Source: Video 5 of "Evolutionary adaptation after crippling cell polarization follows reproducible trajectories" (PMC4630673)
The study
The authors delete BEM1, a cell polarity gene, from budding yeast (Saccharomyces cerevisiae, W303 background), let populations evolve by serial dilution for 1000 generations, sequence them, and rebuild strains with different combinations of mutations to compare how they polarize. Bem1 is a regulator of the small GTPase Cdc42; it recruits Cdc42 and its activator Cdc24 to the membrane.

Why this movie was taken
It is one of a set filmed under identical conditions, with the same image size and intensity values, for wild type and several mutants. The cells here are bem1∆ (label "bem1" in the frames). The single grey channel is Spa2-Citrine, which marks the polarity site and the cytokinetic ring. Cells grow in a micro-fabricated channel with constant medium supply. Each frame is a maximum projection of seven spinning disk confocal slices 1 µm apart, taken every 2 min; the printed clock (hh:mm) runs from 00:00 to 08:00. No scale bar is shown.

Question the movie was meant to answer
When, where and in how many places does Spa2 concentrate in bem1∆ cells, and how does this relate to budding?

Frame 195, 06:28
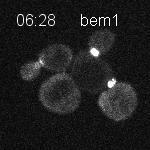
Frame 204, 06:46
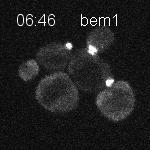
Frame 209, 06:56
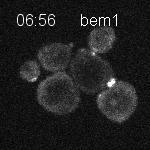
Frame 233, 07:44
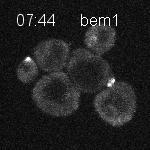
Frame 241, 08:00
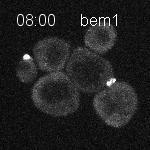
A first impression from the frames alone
A strongly polarized outgrowth is abandoned and then smoothed back into the cell. Seen: an intense patch by 06:36 projects beyond the outline at 06:44 to 06:50, then collapses between 06:50 and 06:54 as the body brightens. A dim nub remains at 06:56, does not resume growth and is hard to distinguish from the rounder outline later. Established: once a normal bud begins it usually continues to grow. Inference: this looks like an aborted bud, or a bulge without a septin collar. It suggests a commitment step between Spa2 focusing and bud maintenance that can fail without Bem1.

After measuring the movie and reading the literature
A yeast cell starts a bud, then quits
In one movie, one yeast cell lacking the polarity protein Bem1 gathered its growth machinery at one spot and pushed out a small bump over about 20 minutes, then lost the machinery within two minutes, and no bud followed there in the remaining hour.

What could not be tested comes first: no brightfield, septin, active Cdc42 or cell cycle marker exists for this cell, and the event was counted once. Why it failed, and whether the wall truly flattened, remain open.

Budding yeast gathers Cdc42 and its partners at one site and grows a bud there. The paper shows that cells without Bem1 often lose the gathered site. Here I asked whether one cell had already begun pushing out a bud.

It had. The first daughter (D1), just finishing its own division, holds a saturated Spa2 patch from 06:34 to 06:52. The patch then vanishes within one 2-minute step: its signal falls from 7207 to 238 while a static patch is unchanged and the cell body brightens. It dissolved; it did not go out of focus. A bright spot can falsely seem to stick out, so the decisive frames are the two after it vanished: the outline still projects 5.2 pixels, against 0.8 before, and the nub is plain. No bud or neck ring follows there by 08:00, and a weaker focus appears at the other end by 07:00.

Of four sharp outgrowths with a known outcome in this movie, three became buds and this one did not. Its patch reached just short of where the mother's successful bud paused before running outward.

The claim that it was smoothed back is weaker. The tip recedes about 3 pixels at three thresholds, but later flattening is mostly growth of the flanks, and a residue depends on threshold. Related bumps did not flatten after losing Spa2: the mother's broad bulge kept its shape, one bem1∆ bem3∆ cell built up its nub as Spa2 came and went, and a bem1∆ cell in brightfield carried a nub for hours. The wall here may have persisted after its fluorescence faded. I recognised no case in wild type, but looked only at 12-minute spacing.

The best explanation is an abortive polarity site that deformed the outline and then collapsed. That septins were missing, that Cdc42 fell first, or that Bem1 secures a separate commitment step is inference.

The source paper already calls bem1∆ polarization often abortive, names spots in this movie that give no bud, and plots spot times. PMC13434654 describes unstable poles lost before budding in bem1 cdc24 lipid-binding mutants. What is left as new is small: one cell in which the lost pole had already raised a bump.

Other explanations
1) The wall nub persisted and only its fluorescence faded (so 'abandoned' right, 'smoothed back' partly wrong): about 0.5, compatible with the best explanation. For: the outline is protein signal; yeast wall does not normally retract (established knowledge); in 3 of 3 related cases the bump stayed (mother for at least 8 min, then absorbed by the next bud's outgrowth; Video 6; Video 2); residue at threshold 26. Against: tip recession at all three thresholds.
2) Small bud that dispersed tip Spa2 normally and then stalled: about 0.1. For: growing buds do disperse tip Spa2. Against: no bud compartment seen, no later neck ring, quick refocusing at the other end.
3) True bud rotated out of the projected volume: about 0.04. Against: abrupt loss, body brightening, steady neighbour, seven-slice projection.
4) Spot glow only: about 0.03. Against: 5.2 px nub without the spot.
5) Light or handling stress: about 0.05. The mother's neck signal also faded around frames 206-210, in time with this loss; it looks like ordinary cytokinesis, and the static patch did not change.
6) Mating projection: under 0.02; the listed bem1∆ Spa2-Citrine strain is MATa.

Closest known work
Nearest: PMC13434654 (opened in passages): bem1-lip cdc24-lip cells have a 'severe polarity maintenance defect, evident as an unstable pole (38% of cells)'; poles of Sec3-GFP form, are lost, re-form, and some cells never bud. Same: weak Bem1/Cdc24 function, poles lost before a bud. Differs: point mutants, exocyst marker, no abandoned bump in the passages I read.
PMC4630673 (source, opened in passages): same cells, abortive Spa2 spots reported; no outgrowth mentioned.
PMC5536948 (opened in passages): Bem1/Cdc24 feedback and early Cdc42 activation; no failed outgrowth found. PMC10579396 (opened in passages): models polarization without Bem1; no failed buds found. PMC3730058 (abstract only): septins inhibit Cdc42; a possible cause of patch loss, untested.
Left as new: only that, in one cell, a lost pole had already deformed the outline.

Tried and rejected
Rejected: focus or illumination loss (static patch unchanged at the step, though it declines slowly from about 12,000 to 8,500 over frames 186-241); saturation glow posing as outgrowth (nub measured after patch loss); repeated frames (none).
Failed or weak measurements: first radial kymograph noisy from dark cell interiors. Frames 231, 235, 237 in a check and several flank values for mother bud 2 in a check broke down and are not used. Flank values for D1's first bud include neighbour contact and are rough. Video 6 nub used a fixed centre and is noisy. Failed nubs in Videos 4, 7 and 8 were looked for only by eye on sparse frames, so absence in wild type is weak. The Video 2 nub cannot be tied to Spa2.
Withdrawn: the mother's bulge and the Video 6 nub as repeats of the flattening; they repeat only the loss of Spa2 from a bump.

